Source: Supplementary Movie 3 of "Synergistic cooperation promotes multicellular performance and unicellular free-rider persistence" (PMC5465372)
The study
The authors selected initially single-celled budding yeast, Kluyveromyces lactis, for rapid sinking in liquid. Multicellular "snowflake" clusters evolved, in which daughter cells stay attached after division. Yeast can also stick together reversibly (flocculation), and the study asks what each kind of grouping does during settling.

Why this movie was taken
A dense suspension of snowflake clusters was filmed in a vertical glass chamber, in water with 20 g per litre galactose, a sugar used to block flocculation by binding the cell-surface adhesion proteins. A companion movie uses glucose instead. Only about 5% of the culture is stained (safranin) and visible. The video was inverted and each pixel's median value subtracted, so stained clusters should appear bright on black. Coloured lines are TrackMate traces showing particle position ± 0.5 s; colour gives relative average velocity. Field about 2.2 x 1.6 mm; playback 2x actual speed; recorded at 0.05 s per frame. No clock or scale bar is printed, and the direction of gravity is not labelled.

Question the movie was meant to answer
How do individual clusters move in this medium, how fast, and how does their motion relate to that of their neighbours?

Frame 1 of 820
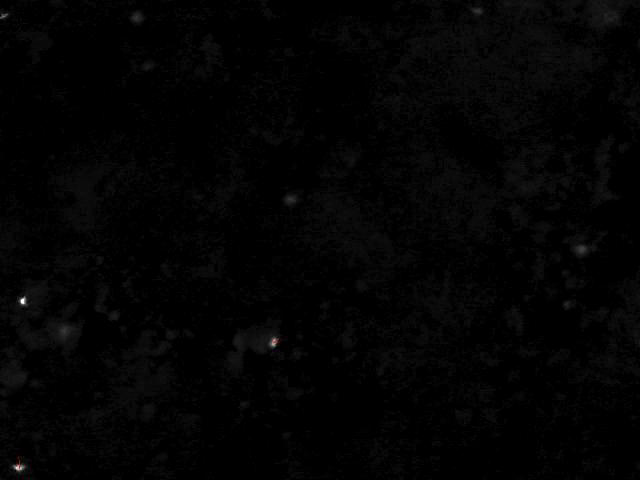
Each snowflake cluster is a branched group of yeast whose daughters stay joined to their mothers through the cell wall after budding, so it sinks as one body. An isolated cluster's settling speed reflects its size, density and drag. In a dense suspension, sinking clusters also push water upward and drag on their neighbours, so a cluster's motion can reflect the flow around it as well as its own weight. Flocculation adds a second level of grouping: surface adhesins bind sugars on other cells and can hold separate clusters together. Free galactose should occupy those binding sites without breaking the mother-daughter joints, so the movie tests how snowflakes move when they are largely unable to floc.

Only a few stained clusters stand out, widely spaced. A few are compact and sharp, while the others are faint and diffuse, probably because they lie out of focus in the chamber's depth. The space between them is not empty: the faint haze there is probably part of the roughly 95% of the culture that is unstained. This image is discontinuous with the sequence it opens, so it should not be taken as the suspension's starting state. Two clusters carry very short traces, too little to show how they travel, and no single frame can show whether any touch unseen neighbours.

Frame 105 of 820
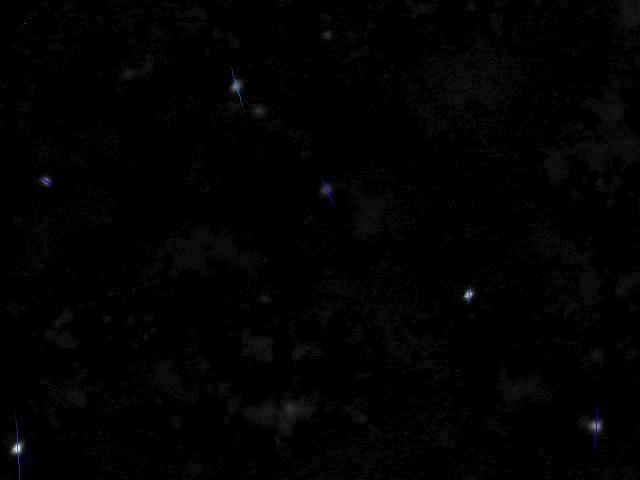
The snowflake clusters are mostly sinking, at very different rates: nearly all move toward the bottom edge, which is probably the direction of gravity. Assuming the stated frame interval, the fastest falls at about 0.5 mm/s, while the slowest tracked ones manage about 0.05 to 0.1 mm/s. Size and density could produce some of this spread, but neighbours can also share a velocity. The fastest bright cluster and a fainter one about 0.15 mm above it fell together for nearly 2 s, keeping their spacing, and a faint patch beside them about 0.2 mm across, probably unstained yeast, fell at the same speed. Another pair descended at about 0.14 mm/s while drawing together, from about 0.29 to 0.2 mm. A faint untracked cluster near the top drifts sideways and upward at about 0.05 mm/s.

A cluster denser than water should not rise on its own, so this probably reflects water displaced by sinking neighbours. The fast pair may ride in a plume dense with yeast, or may belong to one aggregate that galactose did not prevent; moving together cannot separate these. Sharing is not universal: one cluster sank about twice as fast as neighbours not far away.

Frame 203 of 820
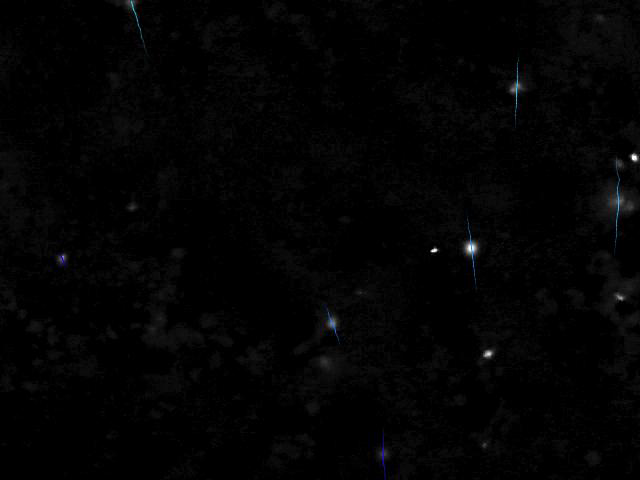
Local flow now seems to govern settling speed more than cluster size does. Large bright clusters enter on one side of the field and fall at about 0.3 to 0.4 mm/s. A small sharp cluster about 0.3 mm below the fastest also descends at roughly 0.4 mm/s, whereas a comparably small one elsewhere sinks at only about 0.04 mm/s. Another small body, beside a falling large cluster, apparently creeps upward, consistent with water returning past sinking neighbours.

Individual clusters also change pace: one of the dim ones speeds up from about 0.14 to 0.2 mm/s as its path turns vertical, and a slow one reverses its sideways drift. Weight is unlikely to change so quickly, so shifting currents are the likely cause, though unseen contacts remain possible. A pair descending together at about 0.17 mm/s stays 0.11 to 0.14 mm apart, but the fainter partner swings from diagonally below to almost directly below. Sheared flow or rotation of a linked pair could do this; co-movement alone does not prove adhesion.

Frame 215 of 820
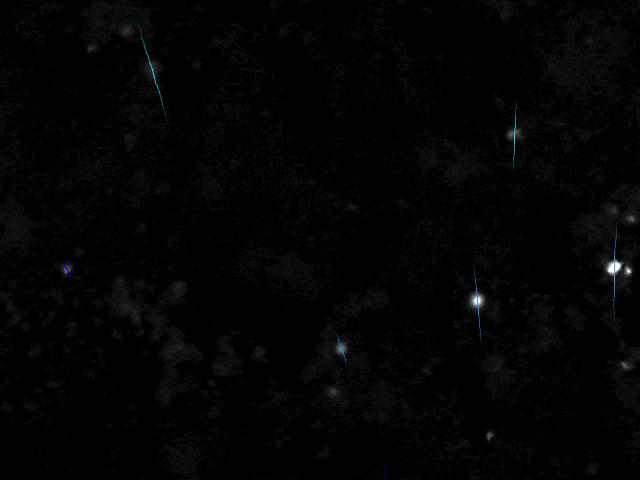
Sinking clusters are travelling as loose streams rather than rigid bodies. At one side of the field, a large snowflake and a small close companion fall together at about 0.37 mm/s, with another cluster below them at a similar pace. Of two fainter ones trailing above, one descends at about 0.35 mm/s and overtakes the other, which manages only about 0.26 mm/s and drops further behind the large one. Such sliding argues against one floc holding the whole group, although the close companion could still be attached.

Outside this stream, the fastest cluster falls obliquely at about 0.4 mm/s and the slowest at about 0.06 mm/s. A small body near the lower edge appears to rise at about 0.06 mm/s, supporting a return flow of displaced water. The slower pair keeps its 0.14 to 0.15 mm spacing with no clear further swing, so shared flow and linkage both remain possible. Sharpening and dimming clusters may be moving in depth, so these speeds omit that component.

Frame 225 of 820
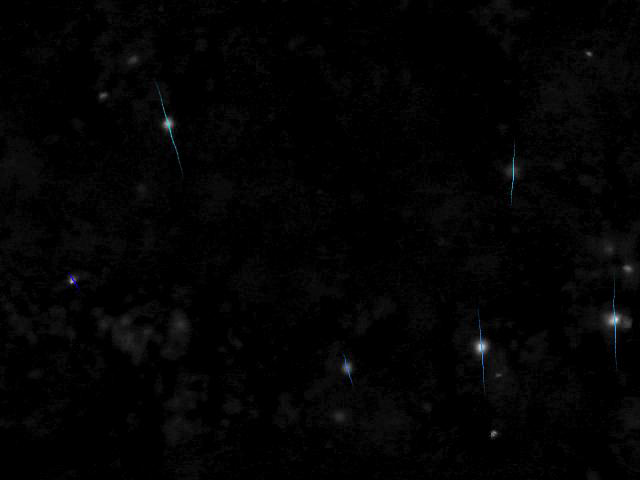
The sinking suspension is sorting neighbours by both flow and individual differences, and more of the loose groupings are now sliding apart. The slower pair had held its spacing, but the fainter lower cluster now falls at about 0.18 mm/s against 0.13 mm/s above it, widening the gap steadily from about 0.15 to 0.17 mm. That weakens the case for a rigid link, though not for a flexible one.

By contrast, the large snowflake and its close companion stay about 45 µm apart and fall together at about 0.36 mm/s, which fits either attachment or tightly shared flow. Both blur within about 0.2 s without changing pace, probably because unstained clusters pass in front of them.

A bright cluster falling at about 0.32 mm/s is closing on a small one nearby that sinks at only about 0.06 mm/s, so proximity in projection does not guarantee shared motion; depth may separate them. The small body near the lower edge now almost hovers. Its rise was brief, but its lack of sinking still fits displaced water opposing its weight.

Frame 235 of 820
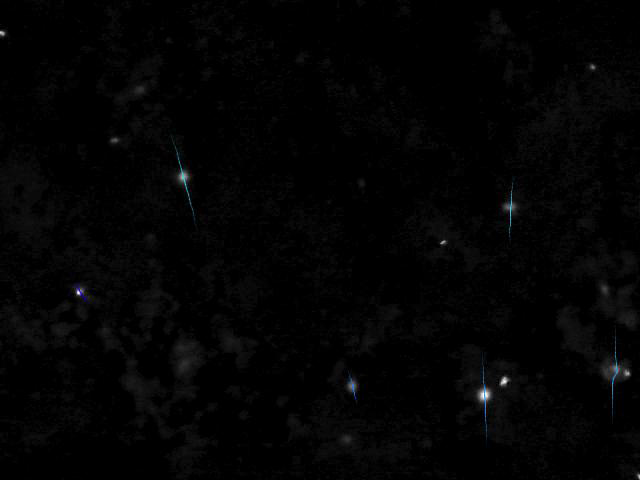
The sinking snowflakes slide past small bodies without carrying them along, so neighbours need not move as one floc. The bright cluster, at about 0.33 mm/s, has overtaken the small body it was approaching, passing within about 70 µm in projection. If the sharp body now above it is the same one, it sank at only about 0.05 mm/s. Another small body, between this cluster and one descending at about 0.25 mm/s, stays in place while flickering. Upward return water could balance its weight, but contact with the chamber wall would look similar.

The slower pair keeps separating, to about 0.19 mm, further weakening a rigid link. The large snowflake and companion still fall at 0.35 mm/s, about 40 µm apart. The companion sharpens first while the large one stays blurred, as expected if unstained yeast clears from in front of one before the other, although a change in their relative depth is possible.

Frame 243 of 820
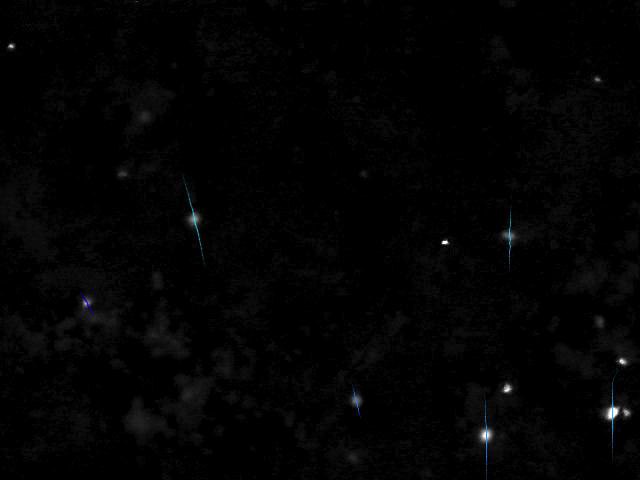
Small bodies now move against the settling: a faint one in mid-field rises steadily at about 0.08 mm/s while clusters on both sides fall at up to about 0.37 mm/s. Denser than water, it is probably lifted by displaced liquid, although the liquid itself is not marked. The hovering small body still does not sink but creeps slightly sideways, weak evidence against it being stuck to the chamber wall.

The bright cluster, falling at 0.35 mm/s, has left the small body it overtook about 0.18 mm behind. That body sinks at only about 0.06 mm/s, confirming they are not linked.

The large snowflake and companion keep their spacing of nearly 50 µm at about 0.36 mm/s, and a newly sharp body follows about 0.18 mm above at the same pace. The large snowflake regained sharpness within about 0.2 s and the overtaken body faded and returned as quickly, which fits unstained clusters passing in front of them. The slower pair's separation has nearly stalled at 0.19 mm.

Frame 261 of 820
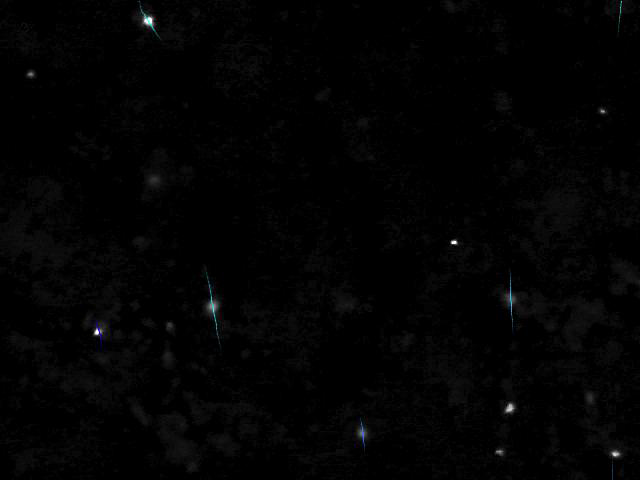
Sideways currents now add to gravity in setting how these snowflakes move. Clusters on one side of the suspension, fast and slow alike, descend while drifting in the same lateral direction at about 0.035 to 0.08 mm/s. Those near the opposite side fall almost vertically or drift variously, so a tilted chamber alone would not explain this; a local current probably does.

Brightness does not predict speed: a newly entered bright cluster sinks obliquely at about 0.15 mm/s, while another lower down falls at 0.34 mm/s. The small hovering body moves about 30 µm sideways without sinking, making attachment to the wall unlikely and support by upward flow more plausible.

The large snowflake and companion leave still together. The body behind them keeps pace at 0.35 mm/s and drifts toward their path, consistent with a shared downward stream. A second small body is left behind by the departing bright cluster, sinking at only about 0.07 mm/s, further evidence against wholesale capture by flocculation.

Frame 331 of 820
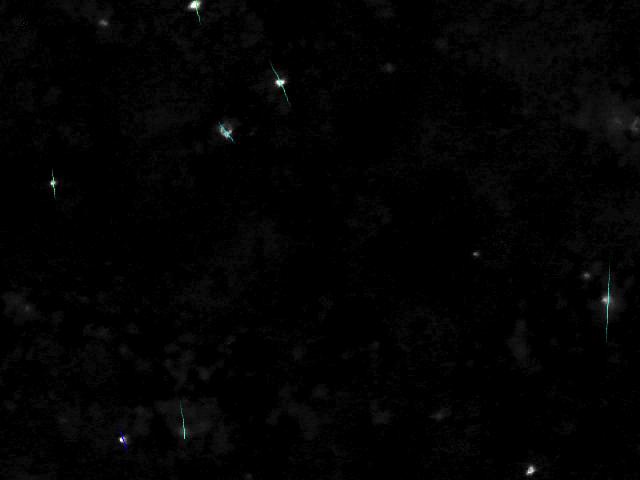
Local flow keeps resetting the pace of individual snowflakes. The bright cluster that entered obliquely at about 0.15 mm/s slows steadily to 0.08 mm/s over 3.5 s, losing some sideways drift too. A newcomer behind it speeds up slightly, from about 0.15 to 0.17 mm/s, so their gap shrinks from about 0.33 to 0.25 mm. Such a change within seconds is too fast for growth; slower liquid, drift in depth toward a chamber wall, or contact with unstained clusters could brake it.

Two close passes test for capture, and neither shows it. A cluster falling at about 0.25 mm/s slips past a small body within roughly 45 µm, yet that body keeps sinking at about 0.06 mm/s. Near the opposite edge from the slowing cluster, one falling at 0.3 mm/s passes another small body, which holds about 0.16 mm/s. Depth separation could explain both, but they fit galactose limiting adhesion. The hovering body does sink slightly, at about 0.01 mm/s, while drifting sideways twice as fast, so its weight is nearly, not fully, balanced by upward flow.

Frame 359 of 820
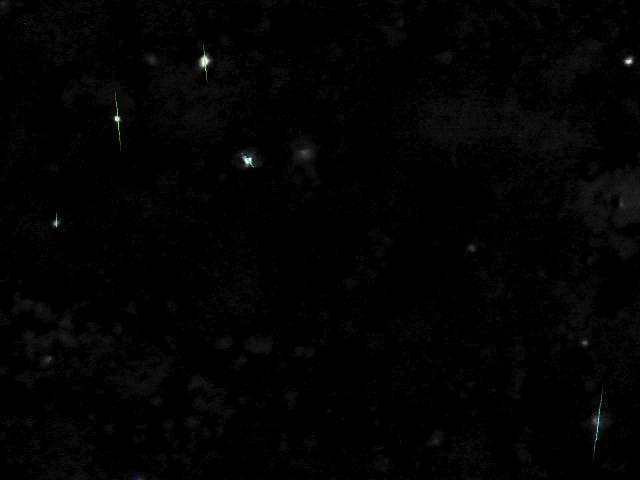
Bigger snowflakes are not consistently sinking faster, so local liquid motion still appears to modify the effect of weight. A small sharp body falls at about 0.24 mm/s and pulls ahead of a much brighter cluster to one side, which manages about 0.14 mm/s. Depth or density could contribute, and unseen attached cells could make the small body heavier than it looks.

The cluster that had been braking keeps slowing, from about 0.085 to 0.065 mm/s, and the faint unstained yeast around it also sinks at only about 0.1 mm/s, which suggests slow surroundings. Its follower, at about 0.17 mm/s, draws nearly level about 0.2 mm to the side, without any jump in the slow cluster's pace. The follower then blurs, probably by moving in depth or behind unstained clusters.

Near the opposite edge, a cluster falling at 0.3 mm/s leaves the small body it passed about 0.27 mm behind, strengthening the case against capture. The hovering body now rises slightly, about 20 µm, so the near-balance between its weight and the surrounding flow has tipped upward.

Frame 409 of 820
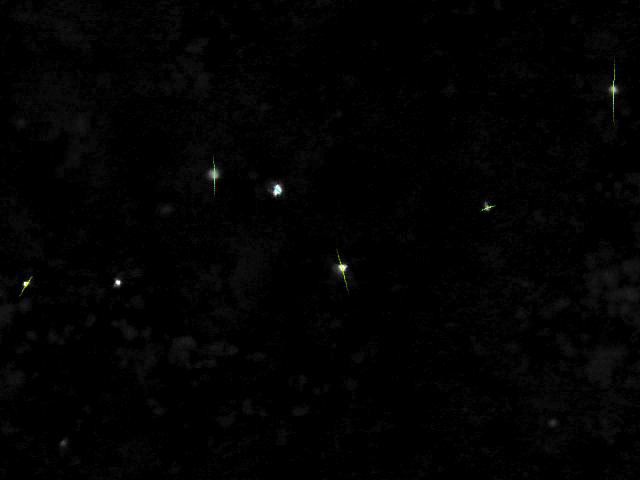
A small body now climbs through the suspension while clusters elsewhere keep sinking. The body that had been hovering rises about 140 µm in 2.5 s (roughly 0.06 mm/s), then turns mostly sideways, which argues against attachment to the wall. Displaced water probably carries it, but the faint unstained yeast around it does not rise with it and mostly sinks slowly, so any upward current must be narrow or lie at another depth.

The braked cluster slows further, from about 0.06 to 0.03 mm/s. Its follower passes below it at 0.16 mm/s, and another bright cluster closes from above at 0.15 mm/s without either matching its pace, so capture is not evident. The follower sharpens, nearly vanishes and reappears within about a second, so passing unstained clusters probably explain its blurring better than depth motion.

Near the opposite edge, the small body left behind slows from about 0.14 to 0.08 mm/s while drifting inward, probably because the downward flow there has weakened. Another small body, at the other side, swings outward, so sideways currents differ across the suspension.

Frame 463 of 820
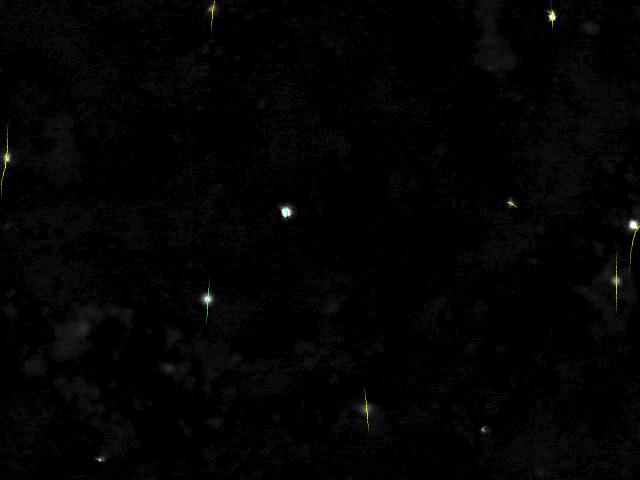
Weight still fails to predict pace in this suspension: the braked cluster, one of the largest and brightest, creeps down at only about 0.03 mm/s. The cluster closing from above passes about 0.2 mm to its side at 0.16 mm/s and is now about 0.3 mm lower; neither changes pace visibly. Its former follower is also far below, falling at 0.18 mm/s. These passes again show no capture, though upward flow, drag near a chamber wall or contact with unstained clusters could be holding the slow one back. It briefly dims and recovers without altering its descent, consistent with unstained clusters passing in front.

Downward streams persist at both sides: one newcomer sinks at about 0.27 mm/s, while opposite it a bright cluster at nearly 0.4 mm/s is gaining on another at 0.24 mm/s. Between them, the body that had been rising now drifts mainly sideways, slowing to about 0.03 mm/s with little net lift, so the local upward current has probably weakened.

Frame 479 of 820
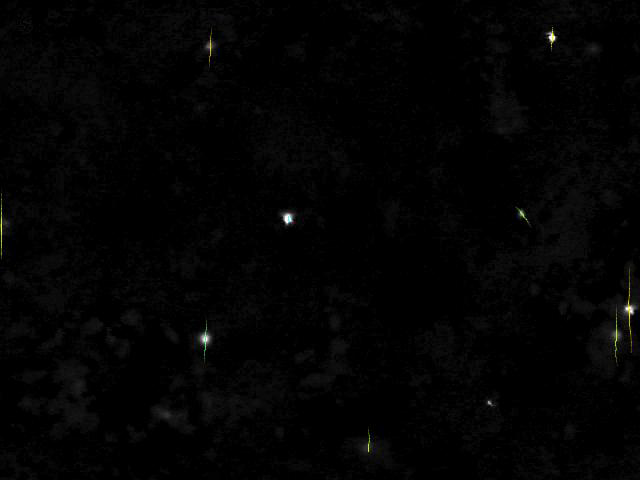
Upward and downward currents continue to coexist in the suspension, but the place where small bodies rise seems to have moved. The body that had stopped climbing now sinks obliquely at about 0.04 mm/s, drifting equally fast toward the fast stream at the near side, which supports weakening lift there. Lower down, a small sharp body appears to rise about 90 µm, at roughly 0.1 mm/s. It fades from view midway, so its identity is not certain, but displaced water could lift it.

In the fast stream, the bright snowflake still falls at about 0.37 mm/s and its dimmer neighbour at 0.23 mm/s, so their separation halves from about 0.2 to 0.1 mm. Neither shows capture so far. Another bright cluster, near the top, manages only 0.1 mm/s, and the braked one still about 0.03 mm/s. The cluster below that one, at 0.17 mm/s, roughly matches a diffuse patch sinking beside it, probably out-of-focus yeast in the same stream.

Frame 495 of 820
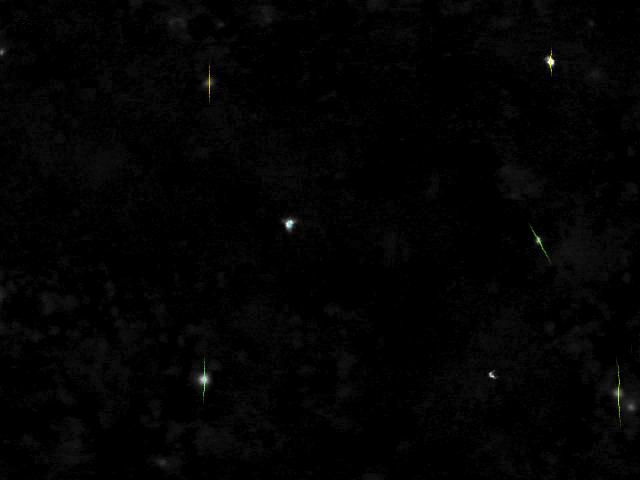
The falling suspension appears to be drawing the formerly lifted body down: its descent, still oblique toward the fast side stream, strengthens from about 0.04 to 0.12 mm/s. A diffuse patch, probably out-of-focus clusters, approaches from above at about 0.27 mm/s with a similar sideways drift, so a downward current may be spreading here. Its own weight is unlikely to have changed.

About 0.5 mm lower, the small rising body climbs another 100 µm at about 0.12 mm/s. It fades once but reappears along the same path, making my earlier identification of it more secure. A return current could carry it, but the faint unstained yeast around it sinks slightly, so that current would have to be narrow or confined to its depth.

In the fast stream, the bright snowflake apparently overtakes its neighbour within about 45 µm in projection. It dims greatly on the way, so its identity is probable. The neighbour still falls at 0.25 mm/s, showing no capture, although depth could separate them. The braked cluster still creeps at under 0.03 mm/s.

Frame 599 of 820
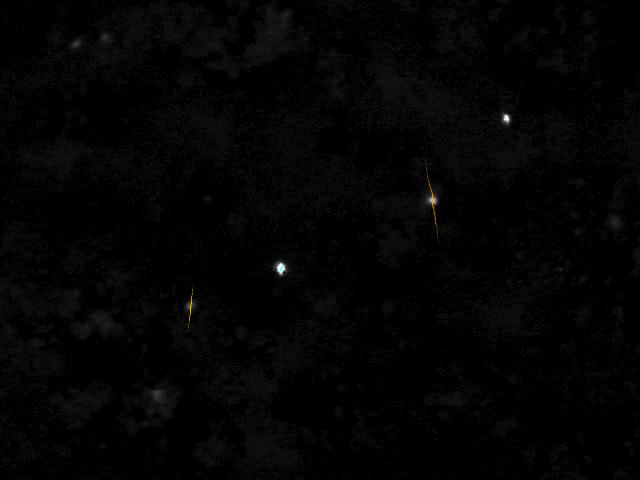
The downward streams in the suspension are relocating, and one snowflake is pushed almost entirely sideways. The bright cluster near the top slows from about 0.1 to 0.015 mm/s of descent while its outward drift grows to about 0.1 mm/s, and it leaves through the side. Two new clusters then fall through the upper middle at about 0.35 mm/s on parallel oblique paths, keeping nearly 0.4 mm apart. Probably the arriving stream displaces liquid outward ahead of it, and such wide spacing suggests shared flow more than adhesion.

Upward and downward motion also persist side by side. The formerly lifted body now sinks at about 0.15 to 0.19 mm/s, passing roughly 0.3 mm from the flickering body that still rises, now at about 0.07 mm/s.

Elsewhere, a diffuse, probably out-of-focus cluster falling at 0.24 mm/s overtakes one sinking at 0.15 mm/s within about 0.1 mm, again without capture. The braked cluster still descends at only 0.03 mm/s but reverses its slight sideways drift, weakening the idea that it is stuck to a wall.

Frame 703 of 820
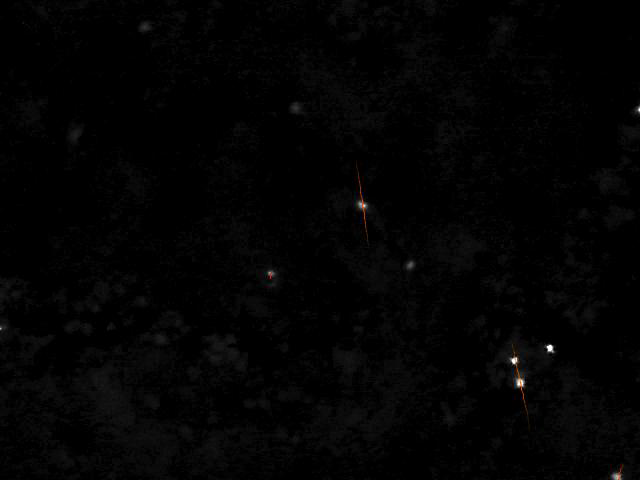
A strong downward stream now carries snowflakes through the suspension, and three of them behave almost like one rigid body. They fall about 1.1 mm in 3.5 s (roughly 0.32 mm/s), and although each fades at times, the two closest stay about 80 to 95 µm apart while the third stays 0.13 to 0.14 mm from the nearer one. All three sides of this triangle turn together by about 25 to 30 degrees, the two longer ones keeping their length to within about 5%, and a faint haze between them, probably unstained yeast, falls with them. Sheared flow would normally stretch a loose group as it turned it, so attachment, perhaps through residual adhesion or unstained clusters, is now the likelier reading, though depth is unseen.

Another pair in the stream falls at about 0.33 mm/s, yet its gap shrinks from 0.31 to 0.26 mm. The two earlier parallel clusters separate to nearly 0.5 mm before the first leaves, so those were probably sharing flow.

Beside this stream, the braked cluster dims and almost stops, sinking only about 20 µm in 5 s while drifting sideways. Farther away, a faint body rises at about 0.03 mm/s, so upward flow still probably opposes weight locally.

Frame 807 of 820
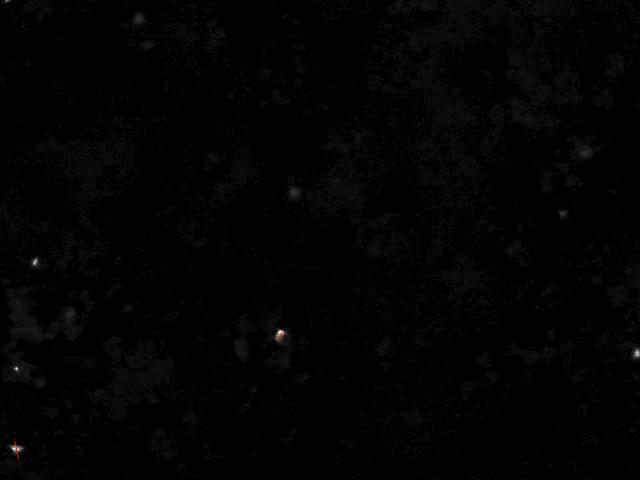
Currents in the suspension have shifted again, and even bright snowflakes can rise. One near the far edge apparently climbs about 0.4 mm in 5 s (roughly 0.08 mm/s) while the triangle falls past at 0.3 mm/s. Another bright one near the top drifts sideways, then exits upward. Water displaced by sinking clusters probably lifts both.

The triangle leaves with its spacings nearly unchanged, still fitting a linked group. The pair behind it keeps closing, from 0.26 to 0.19 mm, because the upper cluster falls at about 0.31 mm/s and the lower at 0.28 mm/s. That weakens the case for a rigid link between those two.

The braked cluster speeds up from about 0.02 to 0.05 mm/s, so its near-stop was temporary. Meanwhile, a faint cluster above it slows from 0.08 to 0.03 mm/s. These two, and others near the side, reverse their sideways drift within a few seconds of each other despite wide spacing, pointing to a shared current rather than adhesion. By the end, two faint clusters near the far edge accelerate to about 0.4 to 0.5 mm/s, suggesting a new downward stream.

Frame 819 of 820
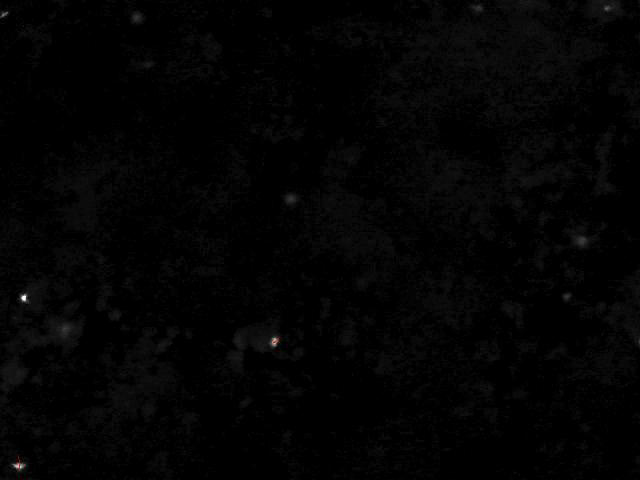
The suspension ends with a confirmed downward stream near the far edge: the two faint clusters there fall about 0.3 mm in 0.6 s, roughly 0.5 mm/s, among the fastest speeds in this movie. They share this flow without keeping their spacing. The upper one is slightly faster, so their gap shrinks from about 0.23 to 0.20 mm, which argues against a rigid link. Two more clusters appear at the top above them, possibly feeding the same stream. Just outside it, the bright cluster still creeps upward at about 0.07 mm/s as it leaves, probably lifted by displaced water.

The braked cluster and the faint one 0.5 mm above it sink at a similar 0.04 mm/s with matching sideways drift, again fitting one slow current. Near the opposite edge, a small bright body falls at about 0.2 mm/s, faster than a diffuse neighbour at nearly 0.09 mm/s. Overall, most clusters move individually through shifting shared currents. The triangle, which turned as one piece, is the strongest candidate for a linked group; the large snowflake with its companion and the fast pair at the start remain possible.

